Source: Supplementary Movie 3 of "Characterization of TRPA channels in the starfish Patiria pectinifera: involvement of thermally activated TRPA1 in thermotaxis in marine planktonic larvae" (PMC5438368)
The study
The authors place free-swimming bipinnaria larvae of the starfish Patiria pectinifera in a seawater chamber whose two ends are held at different temperatures, record where the larvae go, and test whether TRPA ion channels play a part in their response to temperature.

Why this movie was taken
It is one of the assays on normal, untreated larvae, using a warmer and wider gradient than the standard 5 °C ones. About 50 larvae, 4 days old, are spread evenly through the chamber at the start of an assay. The gradient runs from 26 °C (right) to 36 °C (left). The larvae are the small bright spots on a dark background; no fluorescent marker is described, and temperature is not shown in the image. Single panel, whole chamber; the paper gives the gradient length as about 4.5 cm. Time-lapse images were taken every 20 s. No clock or scale bar is printed, and this movie's total duration is not stated.

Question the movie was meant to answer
How do normal larvae move and distribute along a gradient reaching these temperatures, and does this change over time?

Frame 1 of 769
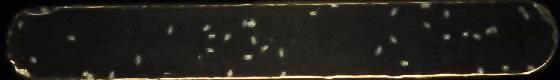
Each bright spot is a whole bipinnaria, a planktonic larva that at four days is transparent, has a working gut, and is driven by bands of beating cilia looping over its surface. The same bands gather food, and in echinoderm larvae neurons lying along them can alter or reverse the beat, so a sensory input can become a turn, a stop or a change of speed. Thermosensitive channels such as TRPA, which let cations into the cell when activated, are candidates for the sensor; the cells that detect heat cannot be seen here. The assay asks whether the larvae's movements redistribute them between water at 36 °C and at 26 °C, both warm for a temperate species. The hot end is probably near or beyond what they tolerate, so heat could either steer them away or impair their cilia and strand them.

At the start the larvae occupy the whole length, with some along the walls and a few in the hottest end, so no strong preference is established. They are patchy: fewer lie in the hottest quarter, and a sparse stretch separates a mid-warm group from those in the cooler half. That may reflect uneven loading or an early response, and one still frame cannot show who is swimming.

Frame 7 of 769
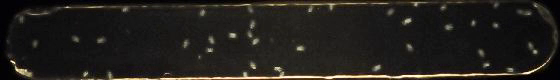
Most larvae are swimming, including those in the hottest quarter, so the heat there has not yet stopped their ciliary bands. Across the chamber they have changed position and heading all at once after a spell with no movement, and that pause is probably the same time-lapse picture held on screen, not larvae at rest. The change is probably one 20 s step, long enough for a swimming larva to travel several body lengths, so individual paths cannot be matched safely. A few bodies, including one in the mid-warm group and one or two against the wall in the hot half, have barely moved and may be resting, stuck or heat-impaired.

The population shows no clear net drift toward the cool end. The hot quarter holds about as many larvae as before, and the sparse stretch near the middle persists. Mixed headings suit undirected swimming so far, although a weak temperature bias in turning or speed would need many such steps to show.

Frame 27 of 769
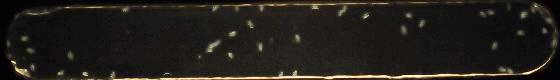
The population is splitting by activity more than by direction: many larvae still swim, but some in the warm half have stopped getting anywhere. Over what is probably five or six 20 s steps, at least three bodies along the hot quarter's walls hardly move. In the mid-warm group several larvae away from the walls also hold nearly the same place for several steps, while neighbours swim past. That strengthens the earlier hint of stalled animals, although the beat itself cannot be resolved. Heat may be disrupting ciliary coordination, or neurons along the bands may have halted or altered the beat; sticking or circling on the spot are also possible.

The swimmers in the hot quarter are not fleeing. Several have worked toward the hottest end wall, while water between them and the mid-warm group has emptied. Cool-half larvae keep moving, a few more of them near the cool end, but this shift is too small to call cool-seeking.

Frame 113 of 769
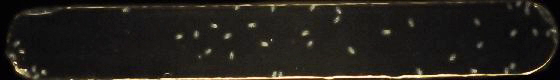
Larvae in the mid-warm group keep losing net movement, but stopping has not made the group larger: about eight or nine lie away from the walls between 31 and 33.5 °C, as at the start (temperatures assume a linear gradient). At least four, at about 31–32 °C, stay put across many steps. One of these settled only during this interval. Some hold the same heading, which suits halted cilia or sticking, while a neighbour keeps its place but changes heading, so its cilia are probably still beating.

The hot quarter's open water has nearly emptied, in both directions. What looks like one larva leaves it in a nearly straight, slow run, from about 34.9 to 32.8 °C over some 20 steps at roughly 0.02 mm/s, cooler at almost every step. That is what escape would look like, although a single animal cannot show that heat steered it. Others along the lower wall end up clustered at the hottest end. Some wall animals I called stalled there were therefore mobile, though one on the upper wall remains fixed. The hot-end larvae still shift, perhaps confined by the walls or impaired in steering. Cool-half larvae swim widely without a clear gain in number.

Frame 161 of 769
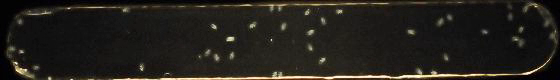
Swimming state now differs along the gradient: larvae in the mid-warm group mostly hold position, while those in the cool half still cross open water. At least four warm larvae keep both place and heading throughout, so their cilia have probably halted or they are stuck. Three others, including a pair near mid-chamber (about 30–31 °C if linear), jitter and turn on the spot. Their cilia are probably still beating, but poorly coordinated or altered by neurons, without producing travel.

The sparse stretch at 30–31 °C is filling, roughly doubling to three or four larvae away from the walls, and it fills from both sides: one larva inches toward warmer water near 30 °C while another, earlier nearly in place, creeps cooler from about 31.3 °C. A body also reappears in the emptied hot quarter, so that water is not strictly avoided. At the hottest end one larva is fixed while neighbours shift.

Two larvae also stay put on the cool half's lower wall, one arriving there early on, so wall stalls alone cannot be blamed on heat. The cool end gains no clear numbers, which still favours slowing over directed escape.

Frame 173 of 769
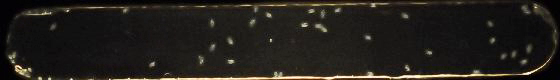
The larvae have been rearranged by something these frames do not show: in the last picture step, changes in the hot end, the mid-warm water and along the walls exceed what they usually build up over 18 steps, about 6 min. The recording was probably interrupted there, or the chamber disturbed, and the bubble-like area at the hot end also jumps in size, which suits elapsed time.

Over the ordinary steps before it, the mid-chamber pair turned on the spot, a neighbour near 31 °C drifted slowly cooler (if the gradient is linear), and another larva swam back and forth near 33.3 °C. One worked steadily along the upper wall at the hottest end. Even the hot quarter therefore had not abolished ciliary swimming.

Afterwards two larvae lie end to end near 30.2 °C, one sits in open water near 35 °C, the hottest-end cluster has a new arrangement, and the two larvae on the cool half's lower wall have left their places. These departures show that some holding ends, but who moved where, and how fast, is lost, so they are not proof of recovery from heat arrest. Several larvae at 31.5–32.3 °C, and the one on the upper wall, keep their places even across this step, so some probably remain arrested or stuck. The cool end shows no clear gain.

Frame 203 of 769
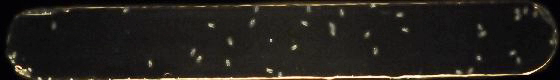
Heat-linked arrest is now complete at the hottest end: the cluster there, which was still shifting before the break, keeps the same arrangement in every picture. The larva in open water near 35 °C (if the gradient is linear) also keeps place and heading. These animals have probably been incapacitated, or are stuck to the wall in the case of the cluster.

Most other warm-side larvae also keep their place, each still or turning. Near mid-chamber, two larvae appear joined end to end. They swing through many headings and drift only slightly cooler, so at least one is probably still beating its cilia, with the attachment or uncoordinated thrust cancelling travel. A larva near 33 °C also turns where it is. In the mid-warm group, one larva stays fixed throughout, while a neighbour turns only at the end. Another travels a little cooler and then back warmer, which is not directed escape.

Stalling is not confined to the hot half: one larva near 29 °C jitters in place and another holds still for most of the interval. Such pauses may therefore be partly normal behaviour. Larvae near the cool end keep swimming, without a clear gain in number.

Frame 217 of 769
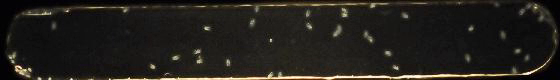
The stalled population still contains animals able to swim, and what they do does not add up to escape. One mid-warm larva near 32 °C (if the gradient is linear) keeps its place at first, then vanishes from it as another body appears by the lower wall at slightly warmer water. If these are the same animal, it moved away from the cool end. Another near 31 °C also leaves, probably toward cooler water. Several neighbours turn almost on the spot, so their cilia are probably beating, while others and the larva near 35 °C stay fixed.

Larvae are also coming into contact near and just cool of mid-chamber. The joined pair still swings around, a second body meets the larva above it, and near 29.5 °C a slow larva drifts up to a stationary one. Slow swimming may prolong chance encounters, with mucus or ciliary currents holding bodies together, though overlap in depth is possible. In cooler water, two apparently touching larvae separate and swim on. The cool end again shows no clear gain.

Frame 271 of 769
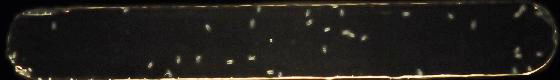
The warm side stays in a standoff between arrest and weak swimming. Larvae near 32–33 °C (if linear) still turn where they are, so their cilia probably beat without useful thrust. The larva near 35 °C keeps its place and heading throughout, and the hottest-end cluster barely changes, which suits lasting impairment or sticking.

Travel that does occur can run up the gradient: a larva first nearly stationary near 29.5 °C makes successively longer moves to about 30.2 °C, and another body appears near 31.5 °C at the end. In the mid-warm group, two larvae touch and then separate. One disappears from view as a body appears by the lower wall in warmer water, possibly the same animal.

The joined pair near 30 °C rotates and drifts only slightly cooler, so its attachment persists. The contact I noted near 29.5 °C instead breaks within one interval, leaving a slow larva there. One near 29 °C also holds station, while cool-end larvae keep swimming without gaining numbers.

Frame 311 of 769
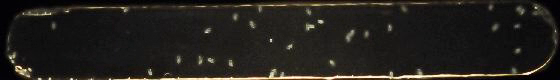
Warm larvae hold their places far more often than cool ones, yet those in the same warm water are not in one state. At 31–33.5 °C (if linear) about four in five positions are refilled at the next step, against about one in four at 26–28.5 °C. Near 33 °C, however, one larva leaves the lower wall, passes a stationary neighbour, turns toward warmer water, then doubles back to the wall and pauses. A body appears near 32.3 °C at the end, probably the same animal. That neighbour keeps its place and heading, while others at 32–33.5 °C mostly turn on the spot. Heat history, sticking or neural control of the bands may explain the difference. Larvae near 35 °C and at the hottest end remain fixed.

The joined pair near 30 °C rotates with almost no net drift, and the larva beside it also holds station. Near 30.5 °C a slow swimmer reaches a stationary larva and is still touching it at the end, although overlap in depth remains possible. Two cool-half larvae also stay on the lower wall, while others swim widely, so stopping is not unique to heat. The cool end still does not gain.

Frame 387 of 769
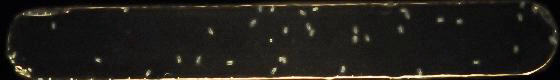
Warm-side ciliary arrest still coexists with working propulsion, and travel runs both ways along the gradient. A larva leaving the wall near 33 °C (if linear) makes repeated moves up-gradient, ending in the nearly empty hot quarter at about 34.4 °C. Its cilia still produce thrust there, so local temperature alone does not stop them; failed steering or weak avoidance could explain its course. Meanwhile one larva runs steadily from about 30 to 29 °C, and another drifts slowly cooler from near 31.5 °C after brief contact with a neighbour.

The long-joined pair near 30 °C turns together until the end, when a clear gap opens between the bodies. Their attachment was therefore probably reversible adhesion or entanglement rather than fusion. One cool-half larva also leaves the lower wall, while the other stays.

Several larvae at 32–33 °C still turn or hold station, and the one near 35 °C remains fixed. More swimmers cross 27–29 °C water, but the cool end does not gain, so sorting remains weak.

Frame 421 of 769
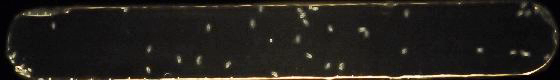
Larvae that can still travel are neither repelled nor drawn by heat as a group: sustained runs go both ways along the gradient. The larva last seen near 34.4 °C (if linear) advances warmer in every step to about 35.2 °C, then disappears from open water, perhaps into the hottest-end cluster. A second, probably the same animal throughout, travels from near 32 to about 33.4 °C, passing larvae that hold station. Over the same steps another moves steadily cooler along the lower half of the chamber, from about 31 to 30.1 °C. Such consistent courses need working cilia but show no common steering. Slow convection in the heated chamber could also carry feeble swimmers, but their stationary neighbours would then need to be stuck or outside the flow.

Several larvae at 31.5–33 °C still only turn or hold place, and the one near 35 °C remains fixed. Near 29.5 °C, two larvae stay close together and end in contact, so the separation I noted may have been only partial. Cool-half larvae keep crossing open water; a few more sit close to the cool end, too few to call sorting.

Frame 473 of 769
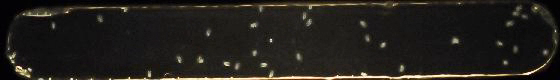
Ciliary drive can persist in water that coincides with arrest for others. The larva that had climbed to about 33.4 °C (if linear) probably reaches 34.4 °C, then loops back across the chamber to the upper wall near 34.1 °C and turns warmer again. This looping suits active swimming with poor steering better than passive drift. Below it, larvae at 32–33 °C keep their places or only turn, and the one near 35 °C stays fixed.

Farther down the gradient, animals are exchanged in both directions. One larva creeps up-gradient from about 30.6 to 31.3 °C, then stops, while two others move cooler in parallel, one from near 30 to 29.5 °C and one on to about 29 °C. If larvae entering warm water slowed and did not leave, it would act as a trap without any preference for heat. The number at 31–33.5 °C has stayed near seven, though, so the movie does not yet show such gathering.

The pair near 29.5 °C parts, touches again and separates, so its contacts are brief and reversible. Swimmers nearest the cool end now look slightly more numerous, with sparse water behind them; this could be the first hint of sorting, but fluctuation remains possible.

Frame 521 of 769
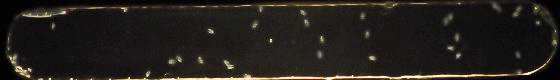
The warm water holds larvae without gathering more of them: about seven or eight lie at 31–33.5 °C away from the walls (if linear), much as before. Several keep their places, some turning, while a slow swimmer meets a stationary neighbour near 32 °C and stays in contact for the rest of the interval. Another body creeps slightly warmer toward the lower wall. Low thrust probably prolongs such meetings, although adhesion or overlap in depth is possible.

The larva that had looped near 34 °C probably goes on into the hottest water: a body passes beside the fixed larva near 35 °C, then nears 35.5 °C and reaches the hottest end wall in successive pictures, and is lost there. Later two swimmers show in the hot quarter's open water at once, near 35.4 and 34.2 °C, just after one appears on the lower wall near 34.4 °C, and at the end one body lies near 33 °C. At least one animal was therefore swimming at 35 °C, and one probably returned cooler, but the wall cluster hides who is who.

Cool-half swimmers spread back into 27.5–28 °C water and regroup, so the small crowding I noted near the cool end was probably fluctuation, not sorting. Slow larvae near 29.5 °C mostly linger.

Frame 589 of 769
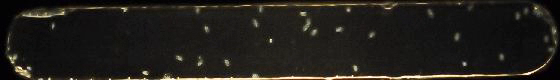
Holding station is still mainly a warm-side state, but it also occurs in cool water. At 31–33.5 °C (if linear) more than four in five positions are refilled at the next step, against about one in three at 26–28.5 °C. Even so, a larva near 27.8 °C turns but keeps its place throughout, and two bodies by the upper wall near 26.7 °C linger together, separating only late. Heat therefore cannot be the sole cause; normal pausing, fatigue or wall contact probably contribute, although other cool-half larvae still cross open water.

One more animal stalls in the warm water: it moves up-gradient along the upper wall to about 32.6 °C, probably as a single animal, then stays, while others at 32–33 °C turn or stall. The group away from the walls does not grow for all that. Near 30.5 °C, a swimmer from slightly cooler water probably joins two slow larvae, and the loose group shifts in and out of contact.

Contact is not lasting arrest: the pair near 32 °C separates, and one body reaches the lower wall about half a degree cooler. Near 29.5 °C, a visiting larva touches a stationary one and leaves. The larva near 35 °C remains fixed, and the cool end still shows no sustained gain.

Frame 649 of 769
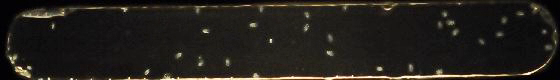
Ciliary arrest persists in the warmest occupied water, but around 30.5 °C (if linear) stalling is proving reversible. The loose group there mixes at nearly every step, with visitors touching and separating, and by the end only two larvae remain near its old position, with two others about half a degree cooler. The band cilia therefore probably still generate thrust at this temperature. One larva also creeps steadily along the lower wall from about 29.7 to 29.2 °C.

By contrast, larvae at 31.5–33 °C keep their places almost without exception, a few turning, and none clearly escapes. Yet only five or six now lie there away from the walls, against eight or nine early on. Warm water therefore holds those that have stopped but has not gathered more, which weakens the idea of a trap. The tiny body near 31.2 °C never changes place, heading or appearance, so it may be debris rather than an arrested larva.

In cooler water, several swimmers gather near 27.7–28 °C and then shift slightly warmer. Chance encounters could explain this, and the cool end still gains nothing, which again argues against directed escape.

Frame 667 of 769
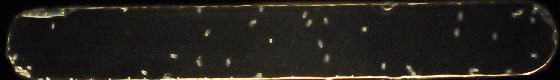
The mid-chamber zone is refilling, so larvae pass through it in both directions. The two larvae near 30.1 °C (if linear) come into contact, part and swap places at successive steps, so their band cilia still produce thrust but little net travel. A body from the upper wall near 29.8 °C probably moves slightly warmer to join them, then shifts by little. Another appears near 29.5 °C and scarcely moves afterwards. Both suit a swimmer slowing after it meets warmer water, although ordinary pausing would look the same.

Farther up-gradient, a larva near 32.4 °C turns without leaving its place. Two near 33 and 33.5 °C shift slightly warmer, showing residual ciliary drive or slow drift. The larva near 35 °C stays fixed.

In cooler water the group near 28 °C disperses, which supports chance encounter. Another larva near 28.6 °C holds station at the lower wall while visitors come close, one ending in apparent contact. The cool end still gains nothing.

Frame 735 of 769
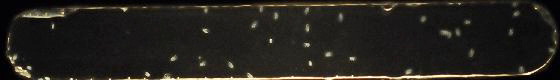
At least one larva swims out of the warm water in which most others are held, so arrest there is not universal. A body lingers near 33 °C (if linear) for several pictures, then moves cooler step after step, reaching about 31.1 °C eight steps later, probably as one animal. It passes larvae at 31.5–33 °C that hold place, several of them turning, so sharing that water does not mean sharing their state: its ciliary bands kept producing thrust. This weakens my earlier remark that none clearly escapes, but one trip could be undirected swimming or delayed heat avoidance. The larva near 35 °C remains fixed.

Near 30.5 °C larvae meet and part, ending as a loose row of four across the chamber, which still suits slowed travel there.

Pausing again occurs in cool water too: one larva near 27.8 °C keeps place and heading for the last five pictures while swimmers pass, two of them ending in apparent contact beside it. The cool end gains nothing, so any heat-driven sorting remains weak.

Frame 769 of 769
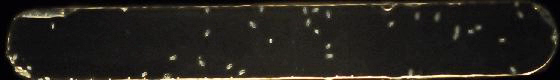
The larvae end the recording divided mainly by swimming state, with heat-linked arrest or weak thrust still explaining more than directed escape. Larvae at 31.5–33.5 °C (if linear) hold place while several keep turning, so their band cilia probably beat without useful propulsion. One leaves the lower wall near 31.6 °C but creeps only slightly warmer. The larva near 35 °C never moves, which suits lasting impairment or sticking.

The swimmer last seen near 31.1 °C cannot be followed safely: bodies then appear on both its warmer and cooler sides, so its escape stays unproven. Around 30–30.5 °C larvae touch and part at least twice, and the loose group ends about as large as it began.

Pausing reaches almost the cool end: a larva near 26.8 °C holds station for most of the interval, then moves off. Cool-half larvae regroup without a gain at the cool end. The movie therefore shows weak sorting at most, and cannot separate thermosensory control, through TRPA or otherwise, from direct heat impairment.

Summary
Bipinnaria swim with looped ciliary bands, and neurons along the bands can modify the beat (in one starfish bipinnaria, dopamine, adrenaline and cholinergic agents reduced beating; PMC7017327), so heat could alter steering, slow travel or directly impair cilia. The movie holds 180 pictures, an hour at 20 s each, plus probably a break of at least several minutes between frames 169 and 173, where far more changes in one step than elsewhere. All temperatures assume a linear gradient.

At frame 1 larvae occupied the whole chamber, and by frame 7 most were swimming. By frame 27 some warm-half animals had stalled. By frame 113 (about 9 min) the hot quarter's open water had nearly emptied in both directions, one larva leaving in a slow, nearly straight run from about 35 to 32.8 °C while others joined the hottest end. By frame 161 (about 12 min) the sparse zone at 30–31 °C was filling.

After the break the hottest-end cluster and one larva near 35 °C stayed fixed to the end. At 31–33.5 °C holding became the rule: positions refilled at the next step rose from about three in ten at the first step to more than eight in ten in the last quarter. At 26–28.5 °C this mostly stayed between one in seven and two in five. Some warm-side larvae still travelled, in either direction.

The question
The movie answers this partly. Behaviour changes over time: widespread swimming gives way to holding or turning at 31–33.5 °C and to immobility at the hottest end, while most cool-half larvae keep travelling. The distribution changes little. Away from the walls, 30–31 °C rises from one or two larvae to about four, 31–33.5 °C falls from about nine to six, the hot quarter's open water thins, and the cool end gains nothing. The mean position hardly shifts.

Other recordings of the study help to read this. Without a gradient (Movie 2) normal larvae show no shift either, and they pause too, so some holding is normal; it is the strong holding at 31–33.5 °C that stands out. Between 20 and 25 °C (Movie 1) normal larvae gather strongly at the warm end. The absence of any such gathering here suggests that these temperatures abolish warm-seeking, mask it by arrest, or lie above the preferred range. Directed escape is not shown: sustained runs go down-gradient (frames 27–113, 307–379, 387–499, 701–735) and up-gradient (frames 349–413). With one run, unsafe identities and no uniform warm control, avoidance cannot be separated from heat impairment, and TRPA is not tested here.

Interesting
1. Larvae sharing 31.5–33.5 °C water differ: some are fixed, some turn, some travel through and out (frames 701–735). Individual heat tolerance or neural control of the bands could explain this. The difference is fairly certain, its cause is not. High-speed imaging of the ciliary beat during heating, then recovery in cool water, would separate arrest, altered beat and sticking. Oxygen should be measured too, because what looks like a bubble enlarges along the hot end's upper wall.

2. Some larvae travel into hotter water (frames 349–413 and 427–495), one looping near 34 °C, while others make equally steady runs cooler. Steering may fail before thrust does. I am moderately sure of the movement but less sure of identity. Continuous tracking beside heat-killed larvae or neutral beads would test drift.

3. Larvae near 29.5–30.5 °C touch, rotate together and part (frames 173–387). Slow swimming, mucus or entangled cilia could prolong contact. Confidence is low, because overlap in depth is possible. Side-view imaging and contact durations at matched density in uniform temperatures would test this.

